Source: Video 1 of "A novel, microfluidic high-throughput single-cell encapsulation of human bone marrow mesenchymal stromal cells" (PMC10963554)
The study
The authors use a microfluidic chip to coat single human bone marrow mesenchymal stromal cells (MSCs) with calcium-free alginate, then test how the coated cells behave in culture and when exposed to immune cells.

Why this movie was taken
It belongs to the culture test of the coated cells without immune cells. MSCs coated with 2% w/v alginate were seeded at 2 x 10^5 cells/ml on adherent tissue culture plastic in chemically defined, serum-free medium at 37 °C, 5% CO2. Single-panel, label-free transmitted-light time-lapse, apparently from the Lux microscope used for this test; no fluorescent marker. The preparation may also contain uncoated cells, and nothing in the frames marks which objects are coated. The printed clock runs from 0 to 2 d 0 h 15 min, with a new image about every 15 min (estimated from the number of distinct frames); the text describes a 3-day culture. Scale bar 200 µm.

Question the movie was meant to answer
What happens to the alginate-coated cells over time on plastic, in position, shape and number?

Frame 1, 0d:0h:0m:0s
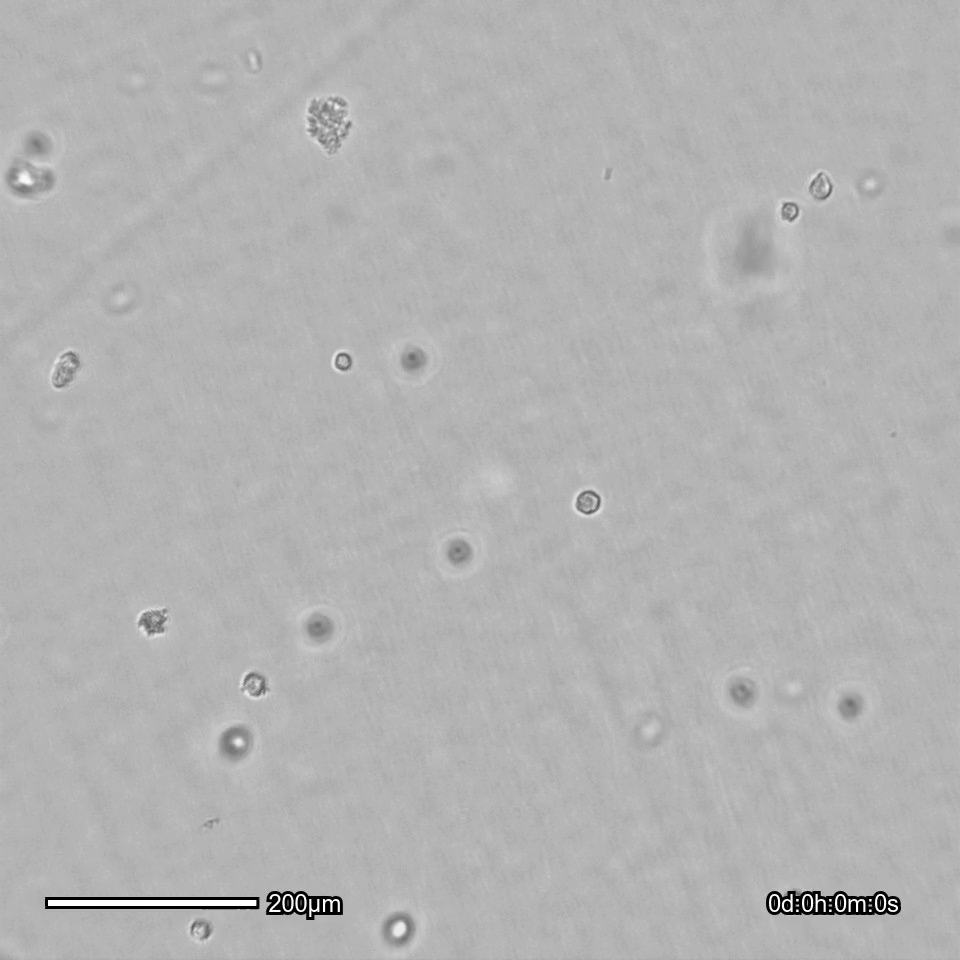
Mesenchymal stromal cells from human bone marrow normally live by anchorage. On plastic, their integrins bind adsorbed matrix proteins, focal adhesions link these to actin, and a rounded cell flattens into a crawling spindle, usually within hours. Here alginate is placed between membrane and substrate. Unmodified alginate carries no integrin-binding motif and adsorbs little protein, yet its hydrated mesh lets nutrients and oxygen through. A coated cell should therefore stay fed but struggle to grip, unless the gel loosens as its crosslinking ions are lost, or the cell pushes through it. Serum-free medium also removes serum's adhesion proteins. The experiment asks whether the cells stay rounded, escape and spread, divide or die.

At time zero the cells are in a freshly seeded, unattached state: sparse, mostly single and rounded, roughly 15–25 µm across, with none spread into a spindle. Several lie in the focal plane, some smooth and some with ragged edges that could be blebs, gel remnants or damage. Others are blurred, so they sit at a different height, probably still settling. The granular cluster about 50 µm long may be aggregated debris or dying cells. No gel shell is clearly resolved; hydrated alginate has little contrast, and the halos around blurred cells are defocus, so coating cannot be judged.

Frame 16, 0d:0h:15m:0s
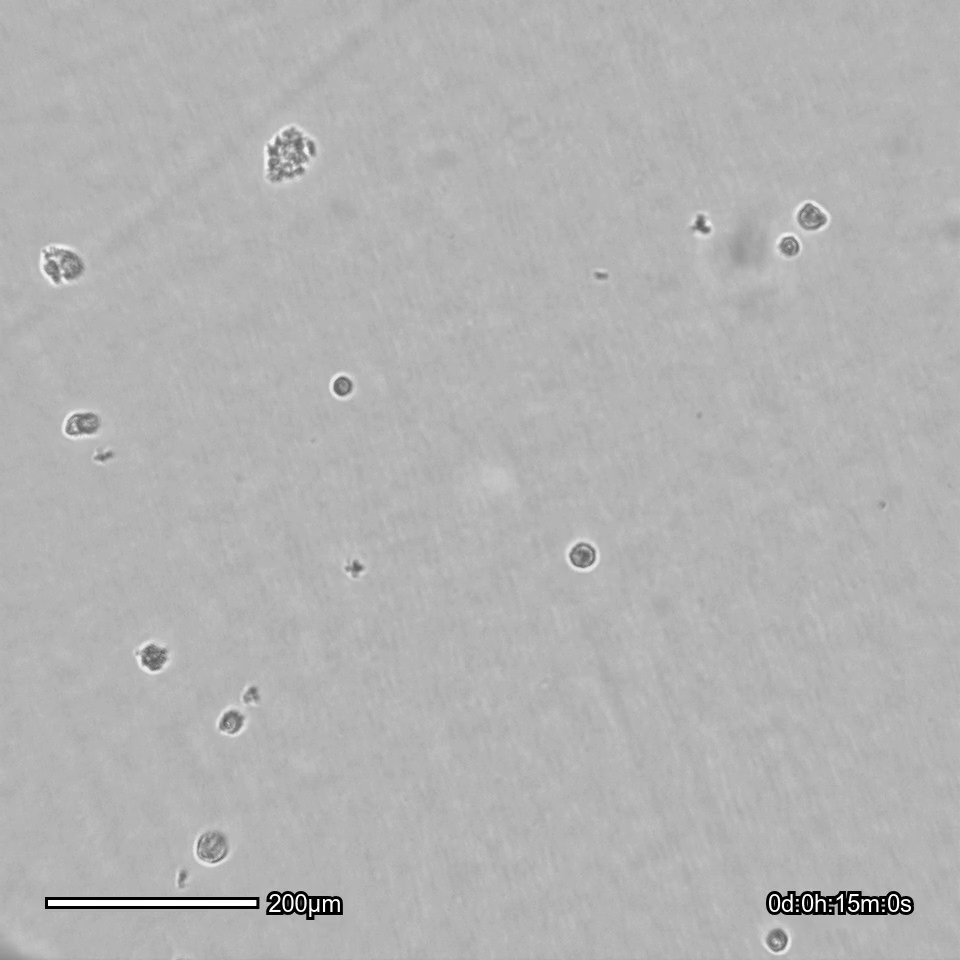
The cells are finishing their fall to the plastic and have not yet gripped it. The defocused cells have left the upper layer: some now probably lie sharp among the others, while flow may have carried the rest out of view, so the changed count need not mean death or division. Cells rounded and in focus at both times have mostly slid the same general way, by about 25–50 µm, while faint background marks stayed put. That is several micrometres per minute at most, faster than MSCs usually crawl, and no cell shows a lamellipodium or tail. Convection or settling currents therefore probably carried them. The elongated body near one edge has also turned, as a loose particle would.

Integrin anchorage is thus still too weak to resist gentle flow, which is expected this early even without alginate. Small irregular fragments have also come into focus, probably sedimented debris or gel. Darker cell interiors may reflect a focus shift.

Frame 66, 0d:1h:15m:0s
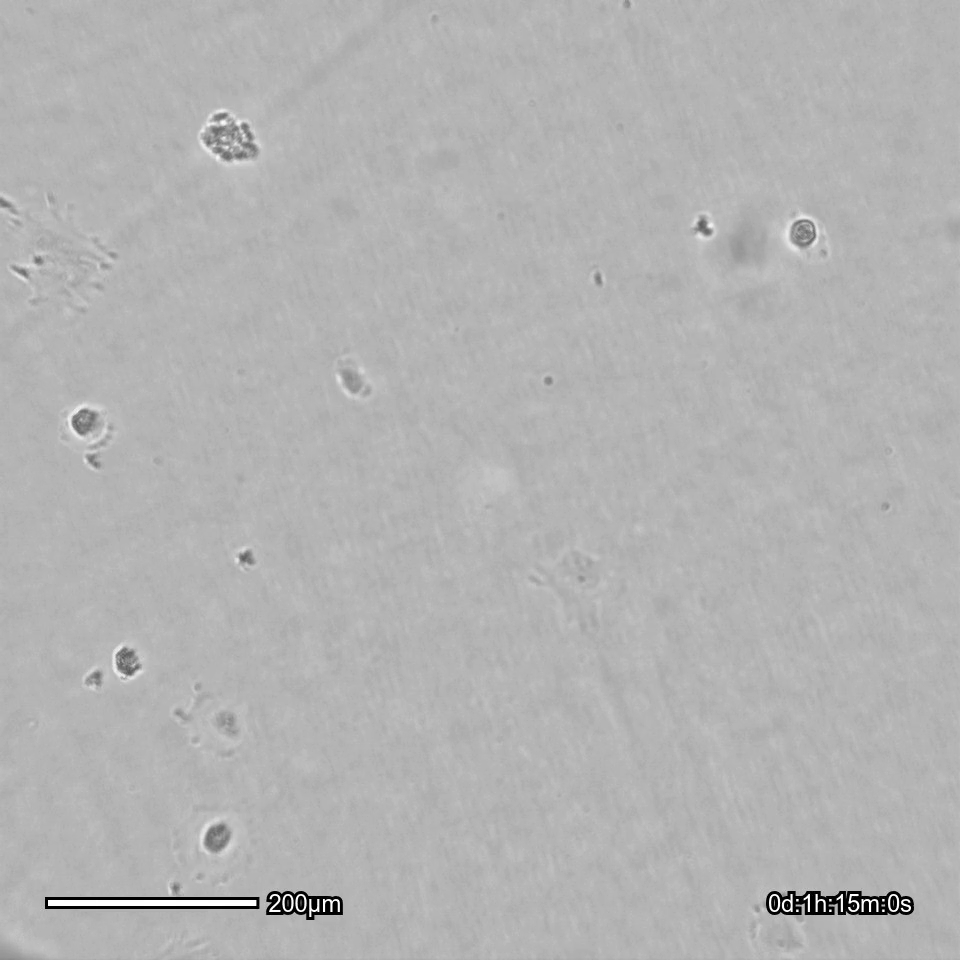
Most of the rounded cells have now gripped the plastic and are spreading, so whatever alginate they carry has not blocked anchorage. Four or five began within 15 minutes, and the large round cell near the scale bar only after 45. Several first put out a fringe all round, as expected when Arp2/3-driven actin pushes a lamella outward and integrins pin it. Their bodies then thin until little contrast remains, so fading here means flattening, not loss. The left-edge cell is furthest along, over 100 µm across with finger-like arms, probably filopodia or adhesion-tipped extensions. Its ragged outline earlier was therefore not a sign of death.

The two-lobed body below it rounded into two units, then one cell gained a fringe; whether its partner spread beneath it is unclear. The granular cluster, one dark ragged cell and the fragments still drift unattached. Such quick spreading suggests these cells are uncoated, or that their gel is thin, incomplete or already loosening; the frames cannot distinguish these.

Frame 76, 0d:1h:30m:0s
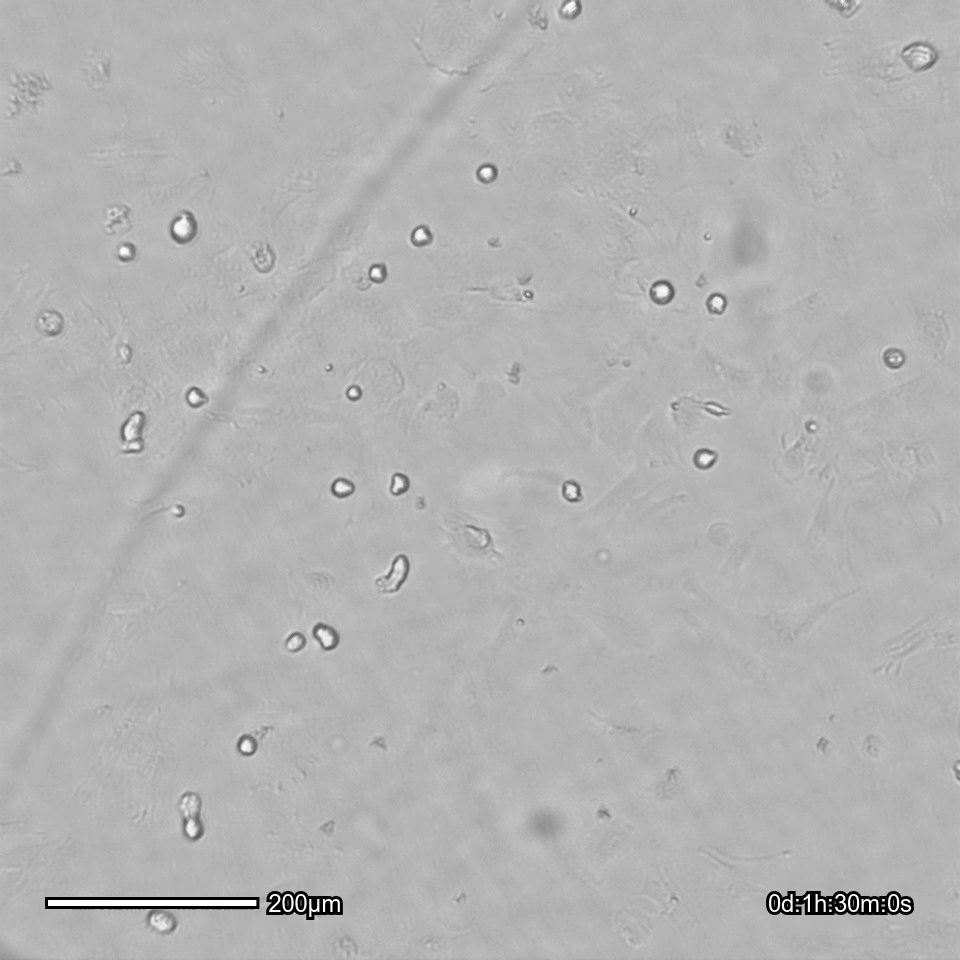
The cells cannot have made this change themselves. In 15 printed minutes a sparse field becomes one with about twenty compact, refractile cells among many thin, spread ones, and no earlier cell can be matched with confidence. The marks on the plastic change as well, a broad diagonal scratch replacing the fainter one, while smudges that must belong to the optics stay put. A different patch of plastic is therefore in view: the vessel was moved, perhaps during an interrupted recording, so this is no measure of growth.

What it does show is two states side by side. Flat MSCs, some with striations that may be stress fibres, have strong anchorage, although division takes far longer than this step and newly settled cells could hardly become long spindles so fast. Others stay round or bean-shaped, about 15–40 µm, perhaps still held off the plastic by alginate, or weakly attached, dying or entering mitosis. The two-lobed body could be a doublet or a division.

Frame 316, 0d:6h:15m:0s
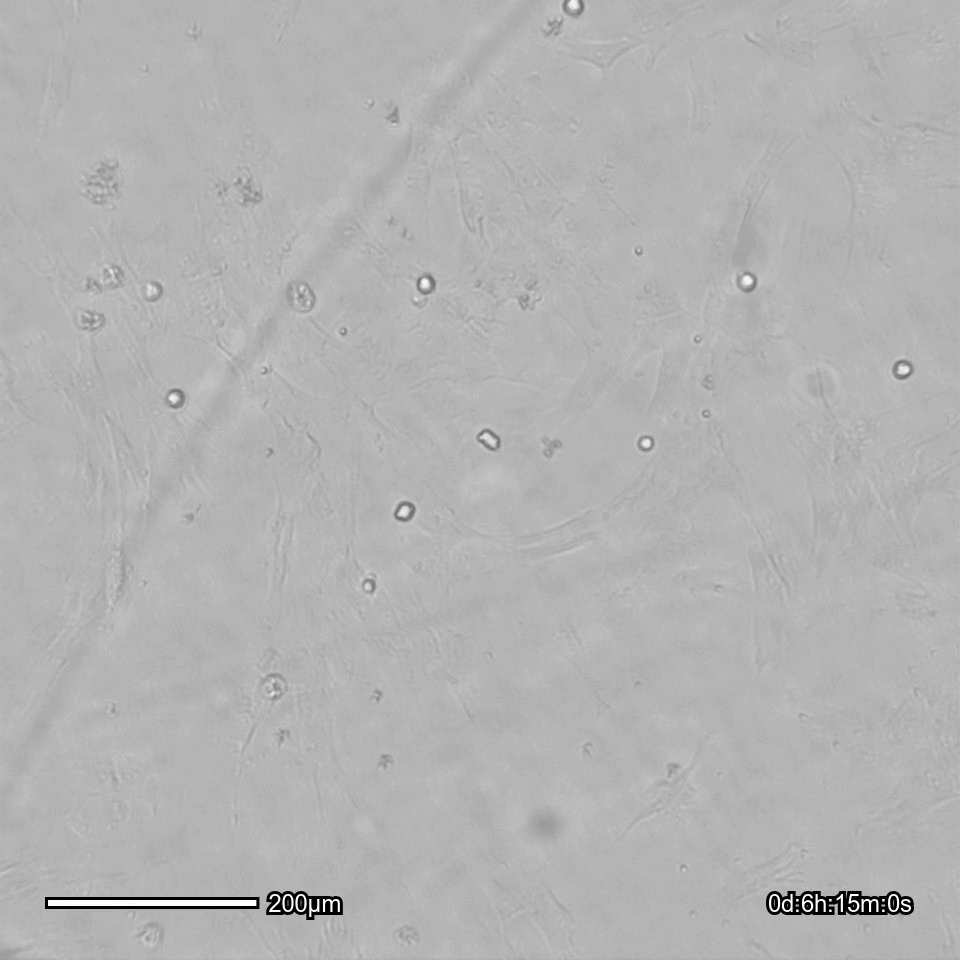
The MSCs are shifting steadily from round to flat, so most of the compact state was delayed spreading rather than a permanent block. Refractile cells fall from about twenty to about nine. At least eight can be followed as they flatten where they lie. The two-lobed bodies each settle into a single patch by about 2 h, so neither was a division; the bean-shaped cell blebs for over an hour and flattens by 3 h 30 min, as does the largest round cell; smaller ones follow one by one up to 6 h 15 min. Each bright body becomes a granular, ragged patch, often within one or two images, and then thins, as adhesion followed by actin-driven spreading would produce. Meanwhile the flat cells lengthen into striated spindles, some over 150 µm long, probably as contractile stress fibres mature.

A minority lags. Some small cells stay round, and a few granular ones remain unspread, perhaps gel-held or dying. Several of these shifted by about 50 µm while a neighbour at the top edge stayed put, so they are probably loosely held, or carried by crawling cells beneath. I see no clear division. A long wait followed by fast flattening fits release from a gel, but equally slow adhesion, and coating still cannot be assigned to either group.

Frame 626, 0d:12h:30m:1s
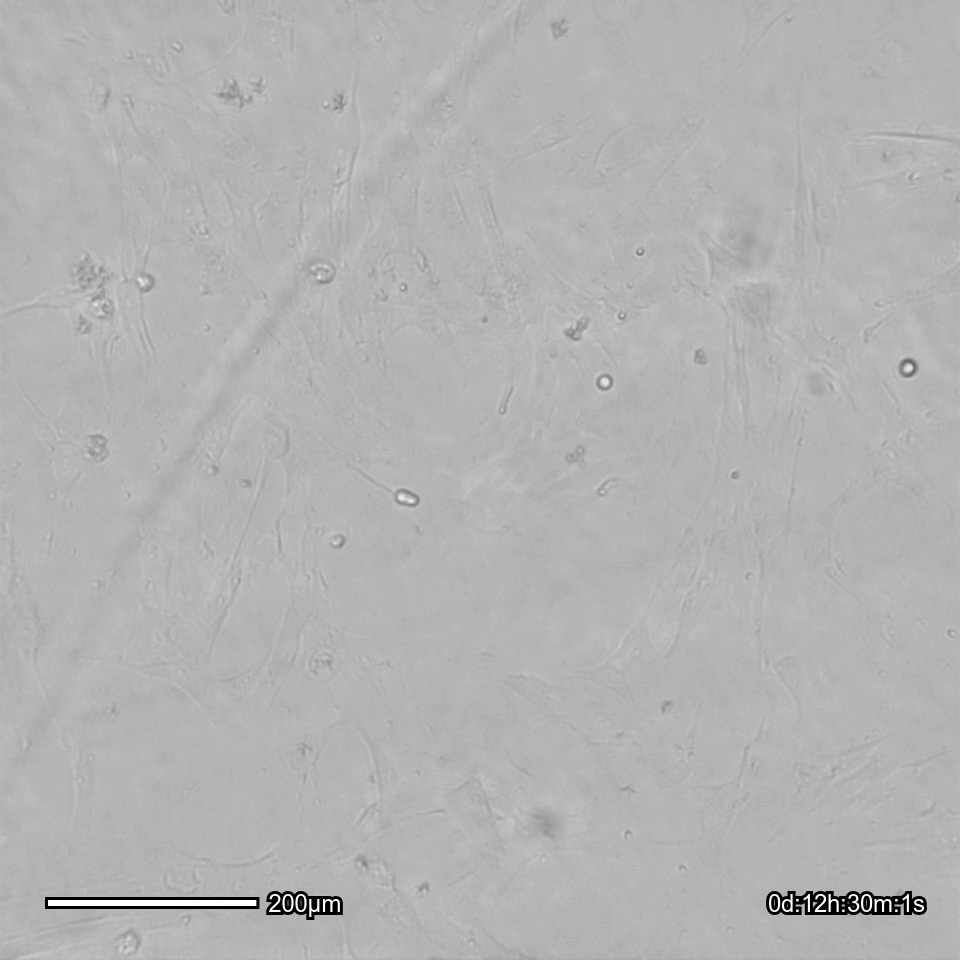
The MSCs have passed from spreading to crawling and rearranging, while the rounded reserve shrinks again. Bright compact cells fall from about nine to three, plus a few small ones, mostly by 8 h 15 min. The losses are again attachment rather than disappearance: between 7 h and 8 h at least four bright spheres dim within one image and leave a granular disc or patch in the same place. The one on the left first has a long thin process and then becomes a low, granular body. Spreading with actin-driven thinning is the likely reading, although a dying cell could look similar for a while.

Granular bodies now move in opposing directions: two on the left gather into a clump while neighbours move away up or down. Opposing paths rule out stage shift and uniform flow, so adherent cells beneath probably carry or pull them. One cluster covers about 75 µm in an hour, fast for crawling, so a retracting process may have dragged it.

Of the bright survivors, one elongates at 9 h 15 min and shifts about 100 µm over the interval, turning as it goes; another, near the right edge, stays fixed and round. I see no clear division. Persistent rounding could mean gel restraint or lost viability.

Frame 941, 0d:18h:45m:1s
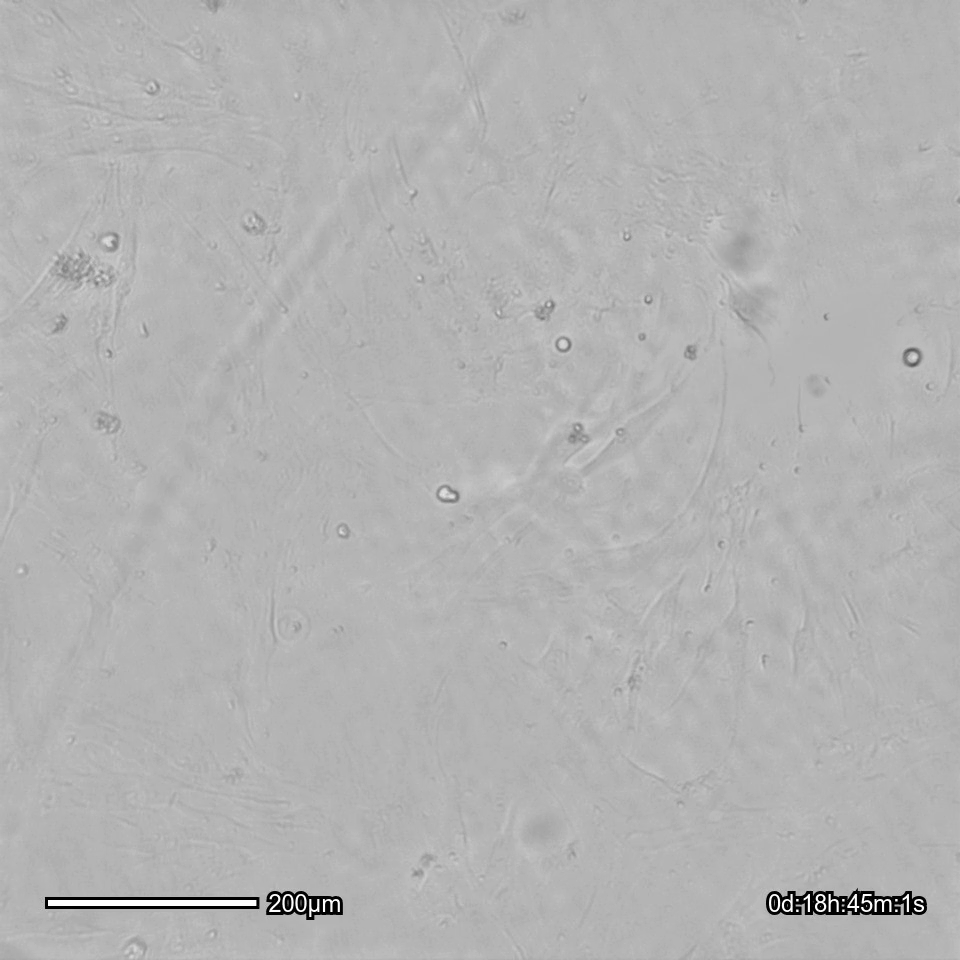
The spread MSCs now form a mobile, contractile layer, while the few remaining rounded bodies have largely stopped converting. Beside the fixed round body, nearly parallel spindles fan out and shift, as crawling driven by actomyosin pulling against shifting adhesions would produce. Towards the end the cells just above and around that body fade into smooth ground. That is not good evidence that they left: thin, transparent cells are nearly invisible in bright field at exact focus [PMC3928359], and no cell is seen retracting from the whole area.

The bright elongated cell drifts only about 45 µm yet turns, shortens and ends two-lobed. It probably remains alive and blebbing, or is a loosely held doublet; no separation shows a division, and no process stays attached to it when it turns.

Another rounded cell moves about 80 µm in two hours, then slows and looks granular. One beside the left clump barely moves for four hours, then jumps about 45 µm, suggesting intermittent pulling by neighbours. Gel restraint remains possible but unproven.

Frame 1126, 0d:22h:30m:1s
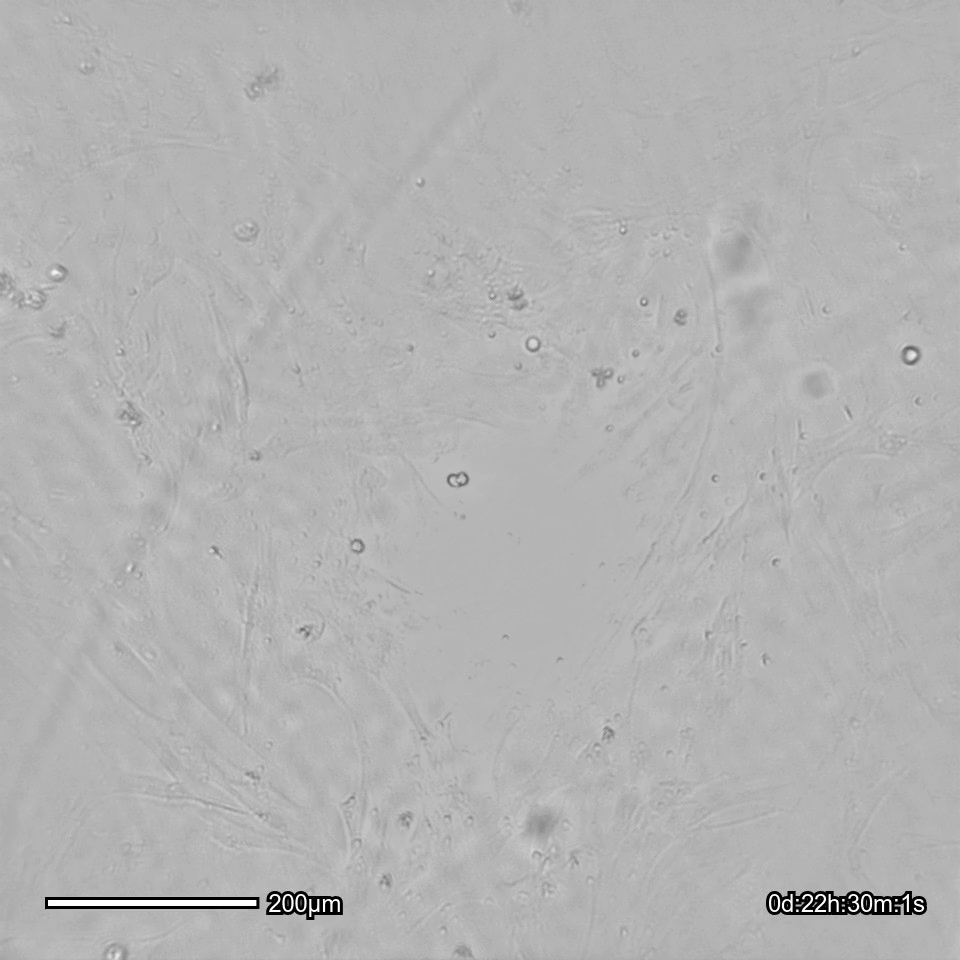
The spread MSCs probably still cover the field; what changes abruptly is how well they can be seen. A smooth area beside the fixed round body extends toward the centre, and at 20 h 45 min it swallows the pair of spindles beneath the central granular cluster within one image. At 22 h 30 min it leaves that side and a smooth area about 200 µm wide appears in the centre, some 300 µm away. Spindles reappear at once where it had been, while the cells crossing the centre 15 minutes earlier become invisible. No cell layer crawls that far so fast, and a fixed smudge changes its halo at the same step, so a focus shift is the cause: thin cells nearly vanish in bright field at exact focus [PMC3928359]. The patch is even smoother than the empty plastic at time zero. It should not be read as ground that the cells have left.

Cell traction is better supported by cargo. The left clump is hauled about 60 µm outward, and the granular body below it stretches into a trailing strand.

The lobed bright cell barely travels but becomes round, elongated, then two-lobed. Division is possible, but its small size and earlier lobing equally fit blebbing or a turning doublet; separate spreading daughters would decide.

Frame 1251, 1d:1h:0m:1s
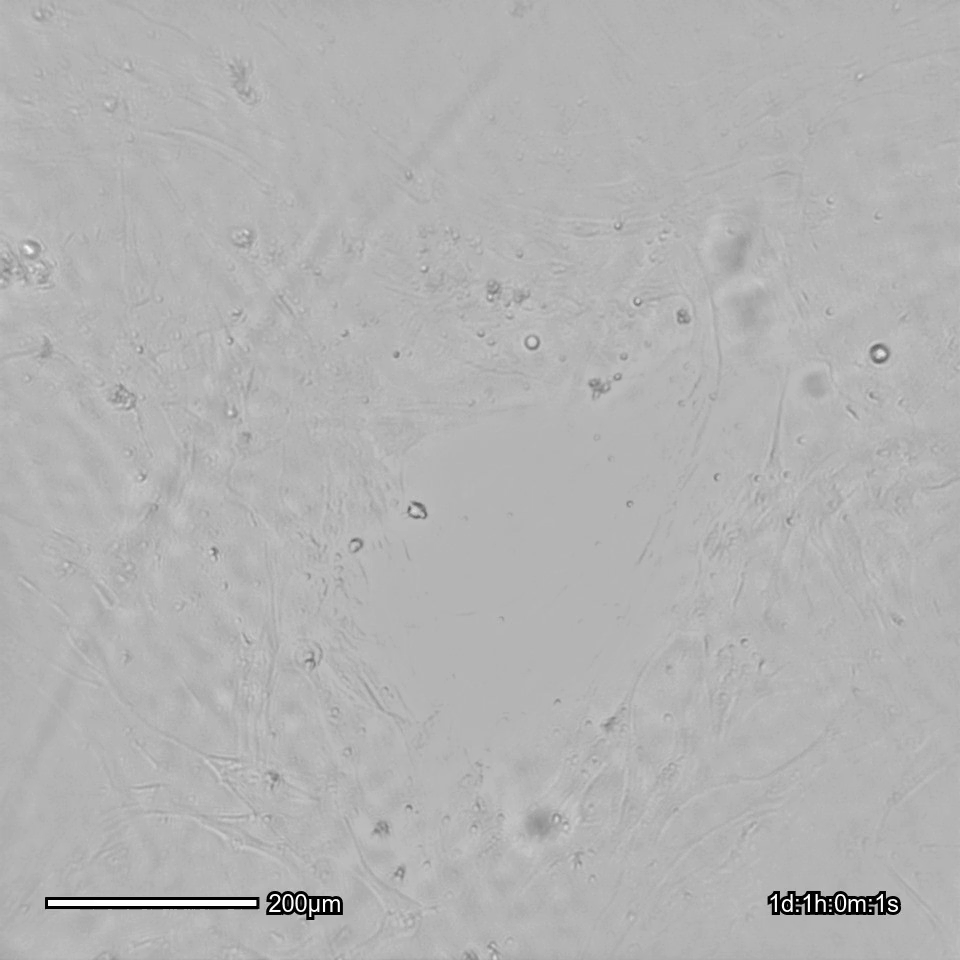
The spread MSCs give no firm sign of retreat around the central smooth area, although it grows from about 200 to roughly 260 µm wide. Its extent changes in steps and partly reverses from one image to the next, most clearly around 23 h 45 min, when the sharpness of the whole field also shifts. Crawling cells or recoiling edges would not do that, so most of the widening probably means that more of the layer lies where focus hides it. A curved edge at the upper-left corner is probably the margin of one thin lamella held between adhesions. The spindles around the patch remain aligned in bundles, as MSCs often do when they share edges and tension.

The bright cell travels about 50 µm and changes shape within each half hour: dumbbell, round with a small bud, three-lobed, round, then angular. Repeated return to one body makes division unlikely and a passive turning doublet less so. It is probably a live, weakly adherent cell, blebbing or amoeboid, perhaps a marrow leukocyte. Such freedom argues against a tight, intact gel shell. The larger round body near the right edge stays unspread and moves only about 30 µm.

